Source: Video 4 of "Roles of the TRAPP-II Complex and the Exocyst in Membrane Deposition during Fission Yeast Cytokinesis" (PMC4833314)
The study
The authors use live imaging and electron microscopy of the rod-shaped fission yeast Schizosaccharomyces pombe to ask where and when membrane is added and removed during cytokinesis, and which transport and tethering factors take part.

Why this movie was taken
To follow the myosin-V motor Myo52 in dividing cells. Upper panels: Myo52-GFP. Lower panels: Rlc1-tdTomato (myosin light chain), which marks the contractile ring; both are shown in grey. The three columns are cells at different stages at the start of the movie; from the text and the ring images they should be, left to right, ring maturation, ring constriction and septum maturation (the frames carry no labels). Middle focal plane, so a ring cut across can appear as two spots. No drug or mutation affecting transport is mentioned. Myo52 was imaged every 0.5 s for 3 min; Rlc1 only once a minute, so the lower panels update rarely. Playback 6 frames per second. No scale bar; cells are about 3.5 µm wide.

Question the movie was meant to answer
How do Myo52 puncta behave in dividing cells, and where do they end up relative to the ring and division plane at each stage?

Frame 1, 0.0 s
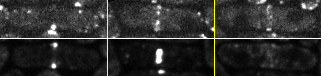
These fission yeast cells are dividing by closing an actomyosin ring at mid-cell while building a septum behind it, which requires new plasma membrane. Myo52, a myosin-V, walks along actin cables, and earlier work shows that it carries secretory vesicles and other cargo to growing tips and the division site. Its puncta are therefore a proxy for delivery, though they report the motor rather than the cargo or vesicle fusion. The movie tests where these puncta arrive as division proceeds.

In the left cell the ring is still full width: Rlc1 marks its two cut edges at opposite sides of the cortex. A bright Myo52 punctum sits at one edge with no equal partner at the other; the larger patch just outside probably belongs to a neighbour's tip. In the middle cell the ring has constricted to a short central bar of Rlc1, yet Myo52 puncta extend beyond it toward the cell sides, so the motor also occupies the plane the ring has already passed. In the right cell Rlc1 no longer forms a ring, but Myo52 still lines the division plane, consistent with septum maturation. Motor localization there apparently does not need an intact ring. A single frame cannot show whether these puncta are arriving, docked or leaving.

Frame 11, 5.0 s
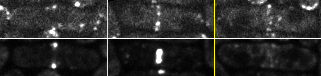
Myo52 at the division site is turning over within seconds while its overall placement in each cell holds. In the left cell, the punctum at one ring edge dims, partly recovers and dims again, ending smaller than it began; motors leaving or slipping out of the focal plane would look alike. The opposite edge, nearly empty at the start, gains a punctum by about 3.5 s that is still there at 5 s, so the initial one-sidedness was momentary. Another punctum seems to cross part of the cytoplasm at roughly 0.6 µm/s, a plausible myosin-V speed, but without heading for the ring.

In the middle cell, puncta flicker yet keep similar positions across the plane, suggesting docking or repeated arrival at favoured sites. In the right cell the line of puncta reshuffles, and one appears just beside the plane, perhaps about to arrive. The unchanged Rlc1 image says nothing about ring motion, because it updates only once a minute.

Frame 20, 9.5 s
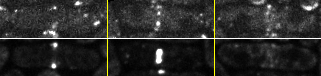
Myo52 traffic runs away from the division plane as well as toward it. In the left cell, a punctum appears in one half by 6.5 s and drifts about 1 µm toward that half's end by 9.5 s, quickly at first and then slowly, as if a motor run gave way to a pause. Nearer the end, a dimmer punctum closes on a bright, stationary one and they touch by about 9 s; this could be clustering on a shared cable or overlap in projection. The motor thus probably still serves the cell end before constriction. One ring edge keeps its punctum, while the other has only weak signal. The patch outside that edge becomes a crescent, supporting a neighbour's tip.

In the middle cell, most puncta hold their places, again favouring persistent sites. In the right cell, the punctum beside the plane stays nearly still until about 7 s, then fades, so my suggestion that it was about to arrive is not supported.

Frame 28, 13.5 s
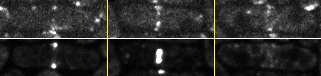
Myo52 clusters near the cell end come apart again, so the contact reported at 9 s was not a lasting merger. In the left cell, the bright end cluster shows a second punctum by about 11 s and three by 12 s. By 13.5 s one has separated, backing away from the end at roughly 0.3 µm/s. That is slow for a myosin-V run, so it may reflect drift or a moving cable. The punctum that had travelled outward wavers in place and fades, perhaps leaving focus.

At the ring edge whose signal had been weak, Myo52 forms a streak reaching into the cytoplasm at 13.5 s. This could be a motor arriving along a cable, but its direction is not yet clear. The opposite edge keeps its punctum.

The middle cell's brightest punctum holds its site, strengthening the case for docking. In the right cell, a punctum appears about 3 µm from the plane by 12 s without approaching it.

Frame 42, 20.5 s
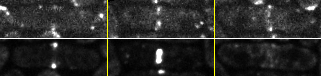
Myo52 holds at the left cell's ring edge as a discrete punctum only for seconds, and its delivery there is not established. The streak seen at 13.5 s has gone by 14 s, when a punctum already lies on the edge. At 14.5 s that punctum is lost and a small spot stands about 1.3 µm away; from 15 s the edge is bright again. One motor cluster would have had to run at about 2.5 µm/s, twice the 1.2 µm/s reported for Myo52-driven dots (PMC3386988), so flicker of motors already docked is as likely. The edge weakens after about 18 s. The opposite edge stays bright to 20 s, then falls to about half its strength. Unloading, departure or focus could explain either loss.

Near the cell end, puncta almost vanish around 17 s, then return brightly by 18 to 19.5 s, which fits motors moving through the focal plane better than stable docking.

In the middle cell, puncta hold their sites along the plane. In the right cell, the distant punctum disappears by 16 s without reaching the plane, while one near the cell side persists in the plane.

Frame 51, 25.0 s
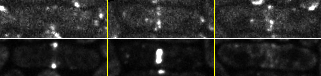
Myo52 is still travelling toward the left cell's end while its ring is full width, and this interval gives a clearer outward run than before. A punctum visible by 22 s shifts about 0.9 µm endward by 23 s, a myosin-V-like speed, then hovers for about 1 s and fades. The bright punctum farther out stays put, but it lies where this cell touches a neighbour and may be the neighbour's. Another, nearer the end at 20.5 s, moves about 0.5 µm away from it and is lost by 22 s, perhaps on a differently oriented cable or out of focus. The ring edges receive no comparably bright punctum: one retains weak signal, the other very little.

In the middle cell, sites along the plane remain occupied, but the brightest dims after about 23 s and looks subdivided, so occupancy is stable while the amount of motor changes. In the right cell, the strongest plane signal shifts from near the cell side to a more central spot by 25 s, by redistribution or new arrival. A punctum nearly 3 µm from that plane brightens without approaching.

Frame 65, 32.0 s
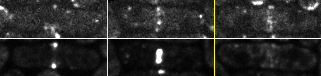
Both edges of the left cell's ring carry discrete Myo52 again, showing that earlier losses there were temporary. The weaker edge recovers from about 26 s, with no traceable inbound run, has a clear punctum by 28 s and keeps it to 32 s. The opposite edge is bright at 27.5 to 29.5 s, then its signal spreads into a dimmer patch reaching about 1 µm into the cytoplasm, probably motors dispersing or shifting along cables.

At the cell end, where ownership with the touching neighbour is unclear, the bright punctum holds until 27.5 s and is gone by 28 s. A weaker one about 1 µm away, inside this cell and bright at 30.5 s, could be the same motors displaced or a new group. A neighbouring punctum moves about 0.5 µm sideways between 25 and 25.5 s, then is lost.

In the middle cell, the site that looked subdivided is compact again by 27.5 s, supporting a persistent docking site with changing occupancy. In the right cell, the dominant punctum gives way to a row of weaker ones along the plane after 29.5 s, while the punctum about 3 µm away fades without arriving.

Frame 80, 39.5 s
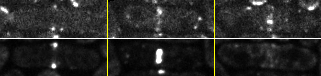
A Myo52 punctum appears to reach the middle cell's ring, the best inbound candidate there so far. At 36.5 s it lies about 1.4 µm beside the plane, near one end of the Rlc1 bar; at 37.5 s a bright punctum touches the plane at that level, and by 38 s it is the brightest on the plane. That averages about 1 µm/s, although it dims between, so the link is inferred. Dominance thus passes from one end of the bar to the other, which means that both persistent sites lie close to the ring's two edges. Two puncta resolve near this cell's end by 38 to 39.5 s, so motors still occur far from the ring.

In the left cell, one ring edge loses its outlying patch and gains a compact punctum by 34 s that persists to 39.5 s, more consistent with motors converging than dispersing. A second sharpens by 37 s about 1.4 µm away and stays put, perhaps paused near the cortex. The opposite edge keeps its own punctum, so both edges are occupied together.

In the right cell, the row becomes dominated by a central punctum from 36 s, by local clustering or new arrival.

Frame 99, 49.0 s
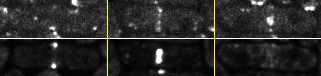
Myo52 at one left-cell ring edge thins and refills within seconds, while the other edge loses its motor. The first dims from 41 to 46 s, then recovers by 47.5 s and by 49 s stretches about 1 µm along the cortex, with no traceable inbound run; perhaps several motor clusters dock side by side. The opposite punctum, present since about 28 s, fades at 43.5 to 44 s, so that occupancy lasted some 15 s. The second punctum that seemed paused nearby has faded by 41 s. The brighter Myo52 closing to within about 1 µm outside the edge probably belongs to the neighbour's tip, so it should not be counted as delivery here. Motors also remain near this cell's end, where one brightens by 46 s.

In the middle cell, the dominant punctum holds its place near one end of the Rlc1 bar and is still the brightest at 49 s, favouring docking, while the pair near the end disperses by 42.5 s. In the right cell, the central punctum stays in place and broadens, favouring sustained accumulation at the centre of the plane without a ring.

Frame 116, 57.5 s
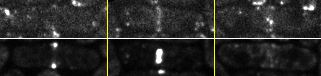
Myo52 at the division plane breaks up into smaller or weaker pools in all three cells, so the gains seen by 49 s were not steadily built upon. In the right cell, the central accumulation elongates along the plane by 52 to 53 s, then resolves into two smaller puncta by 56 to 57.5 s. My reading of sustained accumulation there therefore looks too strong; several motor clusters probably converged briefly.

In the left cell, a punctum appears about 1 µm inside the ring edge by 50.5 s, lingers, and is lost after 55 s as the edge signal thins. This could be a motor cluster leaving the ring, though I cannot trace it from the edge itself. Another cytoplasmic punctum drifts about 1 µm endward over 5 s, reverses slightly, then fades, too slow and irregular for a processive run.

In the middle cell, the punctum near the bar end fades after 50 s and discrete puncta give way to a thin, nearly even line extending past the Rlc1 bar, suggesting motor spread along the plane. A punctum near its end brightens at 56 s, then disperses.

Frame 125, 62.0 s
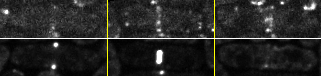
Rlc1 refreshes at 60.5 s and shows ring state changing slowly while Myo52 rearranges within seconds. The left ring keeps its full width after a minute, supporting maturation before constriction. The middle ring's bar looks slightly shorter, by perhaps 0.1 µm, consistent with slow constriction but too small to establish it. In the right cell, the diffuse mid-cell Rlc1 fades to a small spot near one side, fitting further dispersal of ring myosin.

In the middle cell, the thin Myo52 line resolves into puncta by 59 s, so the spread at 57.5 s was brief. One holds its site near an end of the Rlc1 bar, another lies beyond the bar near the cell side; both persist to 62 s, probably docked there. A third, outside this cell, lies beside a neighbour's ring edge.

In the right cell, the central puncta blur together while one strengthens near the cell side, so motor occupies both centre and rim. The left ring's edges retain only weak spots.

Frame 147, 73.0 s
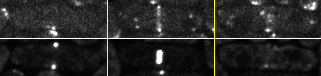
Myo52 stays anchored at the rims of the division plane while its central signal keeps reshaping. In the middle cell, a punctum near one cell side persists beyond the end of the Rlc1 bar and another sharpens past the opposite end. The motor therefore still occupies cortex the ring has left behind, perhaps delivering membrane or septum-building cargo there. In the right cell, one rim punctum also persists as the central group breaks up. Signal beside the plane at the opposite cortex becomes a slanted streak toward the plane at 69.5 to 71 s, then a punctum still about 1 µm away; motors may be on an oblique cable, but arrival is not shown.

The left cell's ring edge weakens, then regains a small punctum by 73 s. The brighter gain, about 0.8 µm outside it, probably reflects motor accumulation at the neighbour's tip. Myo52 that splits along a rounded tip beyond one end of this cell also lies outside its faint Rlc1 outline, so it marks another neighbour; within the left cell, almost no cytoplasmic puncta are visible now.

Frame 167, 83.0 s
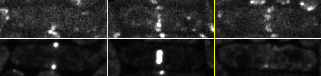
Myo52 in the middle cell now divides between the rim of the division plane and the edge of the constricting ring. The rim punctum dominates to about 77 s, is matched by a short row by 79 s and regains the lead at 81 s; by 83 s the brightest punctum lies about 0.8 µm further in, at one end of the last-updated Rlc1 bar. The rim keeps its own motor throughout, so occupancy fluctuates between two sites rather than one pool sliding along the new membrane. The punctum brightening just outside belongs to the neighbour's ring edge.

In this cell's cytoplasm, two puncta 3 to 4 µm from the plane shift and fade by 78 s. One appears to go outward at roughly 0.8 µm/s, plausible for myosin-V, but neither is seen reaching the plane.

In the right cell, the slanted group gives way to a row along the plane by 78 s, consistent with its outlying motors arriving, though untraced. The left ring edge keeps a small punctum.

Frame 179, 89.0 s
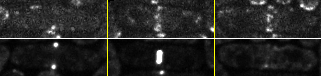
Myo52 in the left cell makes an inward excursion that ends well short of the ring. A dim punctum between the cell end and the plane drifts toward mid-cell from 85 to 88 s, covering roughly 1.2 µm. Most of this comes in one step of about 0.9 µm between 86 and 86.5 s, with near-pauses on either side, so a short motor run or a swinging cable would both fit. It is lost by 88.5 s, still about 3 µm from the ring, by leaving focus or dispersing. One ring edge nevertheless keeps a small punctum, while the opposite edge has little signal.

In the middle cell, the rim punctum regains about the same strength as the one at the end of the last-updated Rlc1 bar by 85 s, and a third site within the bar brightens by 87 s. The lead beside the ring at 83 s was therefore brief and need not reflect the ring drawing motors inward. A cytoplasmic punctum about 4 µm from the plane hovers without approaching.

In the right cell, the row remains, with a persistent punctum near one side, supporting continued motor occupancy without an intact ring.

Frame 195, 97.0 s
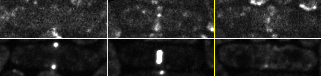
Myo52 makes a clear run to the left cell's end while its ring remains full width. A bright punctum near the cortex about 5 µm from the plane shifts slightly inward by 91.5 s, then reverses: from 92 to 93.5 s it travels about 2 µm to the cell tip, near 1.4 µm/s, close to the 1.2 µm/s reported for Myo52-driven dots in interphase-like tip transport (PMC3386988), and it is still at the tip at 95 s. Tip-directed traffic thus continues during ring maturation. A dimmer punctum nearer mid-cell fades meanwhile.

At the ring, another punctum at 93 s lies about 1.3 µm from one edge and is gone by 94.5 s, but that edge then weakens, so it shows no visible delivery. The opposite edge gains Myo52 at 91 to 91.5 s, only briefly. The gain just outside the weakening edge again fits the neighbour's tip.

In the middle cell, a compact punctum sharpens by 91.5 s near the middle of the Rlc1 bar and stays until 97 s, while a broader pool remains just beyond one end. Motor therefore occupies both the ring and the plane behind it, probably through local docking, since no inbound run is traceable. The right cell's row persists but weakens by 97 s.

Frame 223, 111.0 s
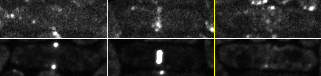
Myo52 travels both away from and toward the left cell's ring in this interval. A punctum about 1.3 µm from one ring edge at 98.5 s runs endward about 2.6 µm by 101 s, near 1 µm/s, then slows. On the other side of the plane, a punctum hovers near the cortex from 105 s, drifts outward, and from 108.5 to 110 s runs about 2.2 µm toward the sparsely occupied ring edge at roughly 1.5 µm/s, stopping about 0.7 µm short, where it lingers to 111 s. These are the clearest opposed runs so far, so cables serving the ring and the cell end probably coexist.

In the middle cell, Myo52 concentrates around one end of the last-updated Rlc1 bar, while its mid-bar punctum is lost by about 106 s. A separate punctum emerges about 1.5 µm from the plane at 106.5 s, closes to roughly 0.8 µm by 109 s, then lingers; it may be pausing before docking, but has not merged.

In the right cell, the row along the plane fades by 111 s while a punctum builds from 105 s at one end of the plane, on this cell's own rim rather than at the adjacent neighbour's tip.

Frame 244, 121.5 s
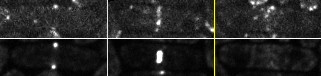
Myo52 gives its clearest delivery to the left cell's ring. The punctum that ran inward and paused about 0.7 µm from the sparsely occupied edge wavers along the cortex, backing off to about 1.4 µm by 115.5 s; it then moves in at about 0.5 µm/s, touches the edge at 117.5 s, and from 118 s a single brighter punctum sits there to 121.5 s. It remains traceable in nearly every frame, though dim at times, so arrival followed by docking is well supported. The Myo52 outside the opposite edge disperses, probably at the neighbour's tip.

Rlc1 refreshes at the end: the left ring keeps its width, while the middle bar shortens again, by about 0.2 µm, strengthening the case for slow constriction. There, the punctum lingering beside the plane fades by 111.5 s as the pool next to it brightens, which may be docking, and Myo52 compacts near that end of the bar.

In the right cell the small Rlc1 spot is lost, yet Myo52 regroups by 116 s between the plane's centre and one rim, then dims there as a slanted row forms toward the opposite, steadily occupied rim. Motor recruitment therefore continues without visible ring myosin.

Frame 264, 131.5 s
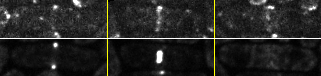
Myo52 stays docked at the left cell's ring edge: the compact punctum seen there from 118 s remains to 131.5 s with steady strength. This supports arrival followed by docking, though motor retention does not show vesicle fusion. A second punctum about 1.4 µm away along that cortex at 124.5 s closes to about 1 µm by 126.5 s, but at 127 s only a dimmer one lies farther out, so joining is not shown. In the cytoplasm, another wavers until about 130 s, then moves roughly 0.6 µm toward mid-cell, as if a paused motor resumed its run, but remains about 2 µm short of the plane. The bright Myo52 beyond this cell's end and outside the opposite ring edge fits neighbouring tips.

In the middle cell, the heaviest occupancy shifts by 130 s from one end of the Rlc1 bar to the opposite rim, about 0.6 µm beyond the bar, as the first site dims. The plane between stays occupied and no inbound run is traceable, so local recruitment and loss are likely.

In the right cell, the slanted row reorganizes along the plane by 126.5 s; its centre later weakens while a rim patch remains.

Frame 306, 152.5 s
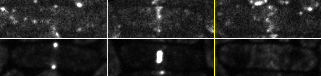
Myo52 makes its clearest approaches to the middle cell's plane. A punctum leaves its outlying position at 142.5 to 143 s and runs about 1.3 µm to within 1 µm of the plane by 144 s. Another, long parked near the cortex, runs about 2.7 µm from 149 to 150.5 s, nearly 1.8 µm/s, again to within about 1 µm. The first is then lost; a weaker punctum lingers beside the plane after the second, so docking is not proved. The rim stays the brightest site to about 151 s, while a row extends inward; by 152.5 s a site within the span of the last-updated Rlc1 bar matches it.

In the left cell, occupancy passes from one ring edge to the other. The punctum docked since 118 s weakens after about 138.5 s and is faint by 144 s, a stay of 20 to 25 s, while the opposite edge gains one by 134 s that lasts to about 150 s. No motor is seen crossing between them. The cytoplasmic punctum comes within about 1.7 µm of the second edge by 136.5 s, then backs off and fades.

In the right cell, puncta spread across the plane in a zigzag, perhaps occupying both daughter membranes flanking the septum.

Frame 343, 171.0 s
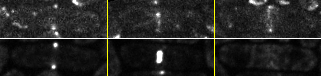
Myo52 makes a traceable run toward the left cell's ring, and both edges then hold discrete motor. A punctum about 3 µm from one edge at 164 s moves inward about 2 µm by 166 s, near 1 µm/s, and blurs; an irregular patch lies about 0.8 µm inside the edge at 167 to 168 s, closes on it, and a compact punctum sits on the edge by 170.5 s. The last step is diffuse, so identity is inferred, but this fits a cable run followed by docking. The spot just outside probably remains the neighbour's tip. The opposite edge regains its punctum from about 159 s and keeps it to 171 s. Toward the cell end, a wavy trail of Myo52 about 2 µm long appears at 171 s, perhaps several motors on one curved actin cable.

In the middle cell, the heaviest punctum holds near one end of the last-updated Rlc1 bar from 155.5 s, then shifts inward by up to 0.5 µm after 165 s, perhaps following the shrinking ring.

In the right cell, the zigzag narrows into a nearly straight line, with one rim punctum persisting from about 158.5 s. My suggestion that it marked two daughter membranes is therefore not supported.

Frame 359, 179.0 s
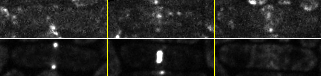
Myo52 in the middle cell ends beside the middle of the last-updated Rlc1 bar rather than at its end. The dominant punctum creeps inward about 0.3 µm more, to lie roughly 0.8 µm inside the bar's end, as motor elsewhere on the plane thins. Motor may be following the closing ring, but the bar is by now a minute old. Two puncta stand out about 2 and 3 µm from the plane at 179 s, perhaps on one cable, with unknown direction.

In the left cell, the curved trail seen at 171 s shortens by 172.5 s and is faint by 173.5 s. Because it had stretched inward only at 171 s, this is better read as a cable or motor cluster shifting in and out of focus than as a run away from the ring. At the ring, one edge keeps and finally strengthens its Myo52, while the opposite punctum fades after about 174 s, so two-sided occupancy was brief this time.

In the right cell, the line breaks up while the rim punctum persists, having stayed bright about 20 s. Comparing the three stages, motor occupies ring edges in the first, ring and plane in the second, and the whole plane with its rims in the third, individual clusters lasting seconds to tens of seconds.

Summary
Fission yeast divides by closing an actomyosin ring while adding plasma membrane and septum. Myo52, a myosin-V known from earlier work to carry vesicle-tethering exocyst subunits along actin cables at about 1.2 µm/s (PMC3386988), reports motor position here, not cargo or fusion. The left cell's ring never narrowed. Puncta crossed its cytoplasm in both directions at 1 to 1.5 µm/s, and Myo52 at its more clearly seen ring edge came in spells of about 18 to 27 s (3 to 21, 26 to 43, 118 to 144 and 158 to 177 s) separated by up to a minute of near absence. In the middle cell the Rlc1 bar shortened by about 0.1 and then 0.2 µm at the 60.5 and 121 s updates, consistent with slow constriction, while Myo52 occupied both ring and the plane already passed. Its heaviest site moved repeatedly between ring edges and rims. In the right cell the residual Rlc1 spot was lost by 121 s, yet Myo52 kept regrouping along the plane, and motor stayed at one rim from about 40 to 100 s and at the other from about 102 s onward. Motor turnover was thus much faster than ring change. The middle and right cells are adjacent in one field: the spot just outside each plane is the other's rim.

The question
Largely answered for position, partly for behaviour. Final positions are fairly clear: ring edges during maturation (118 to 131.5 s, 171 s), ring plus the plane behind it during constriction (0, 62, 111 s), and the whole plane including its rims once the ring is gone (0, 62, 179 s). Several puncta run inward: in the left cell from 108.5 to 110 s, then docking at 117.5 to 118 s, and from 164 to 166 s before the edge fills by 170.5 s; in the middle cell from 36.5 to 37.5 s, 143 to 144 s and 149 to 150.5 s. The docking step is well supported only at 118 s; elsewhere it is inferred. One focal plane loses many runs, neighbours' tips confuse the edges, and there is one cell per stage. Vesicle fusion is not shown.

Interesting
First, Myo52 also runs away from the plane while the ring is full width: about 2 µm to the cell tip (92 to 93.5 s) and about 2.6 µm from near the ring (98.5 to 101 s). Division-site and endward traffic therefore probably coexist. I am fairly sure of the motion, less of its cause, since cables themselves may move. Imaging Myo52 with an actin-cable marker in fast z-stacks would test this.

Second, the middle cell's heaviest Myo52 alternates between rim and ring (73 to 89 s, 121.5 to 152.5 s), then creeps inward by about 0.8 µm (165 to 179 s). Separate docking sites might compete for motors, occupancy may simply fluctuate, or motor may follow the ring. Relocation is clear, its mechanism uncertain. Co-imaging with exocyst and TRAPP-II subunits and with Rlc1 at the same rate, then repeating in mutants of each, could distinguish these.

Third, the two edges of the left ring gain and lose Myo52 independently, sometimes both occupied (28 to 43 s, 171 s) and sometimes one, with stays of about 20 s. Dwell might reflect cargo unloading, but focus loss is a strong alternative, so confidence is low. End-on ring imaging with a Rab or v-SNARE cargo marker could measure whether cargo leaves before the motor.

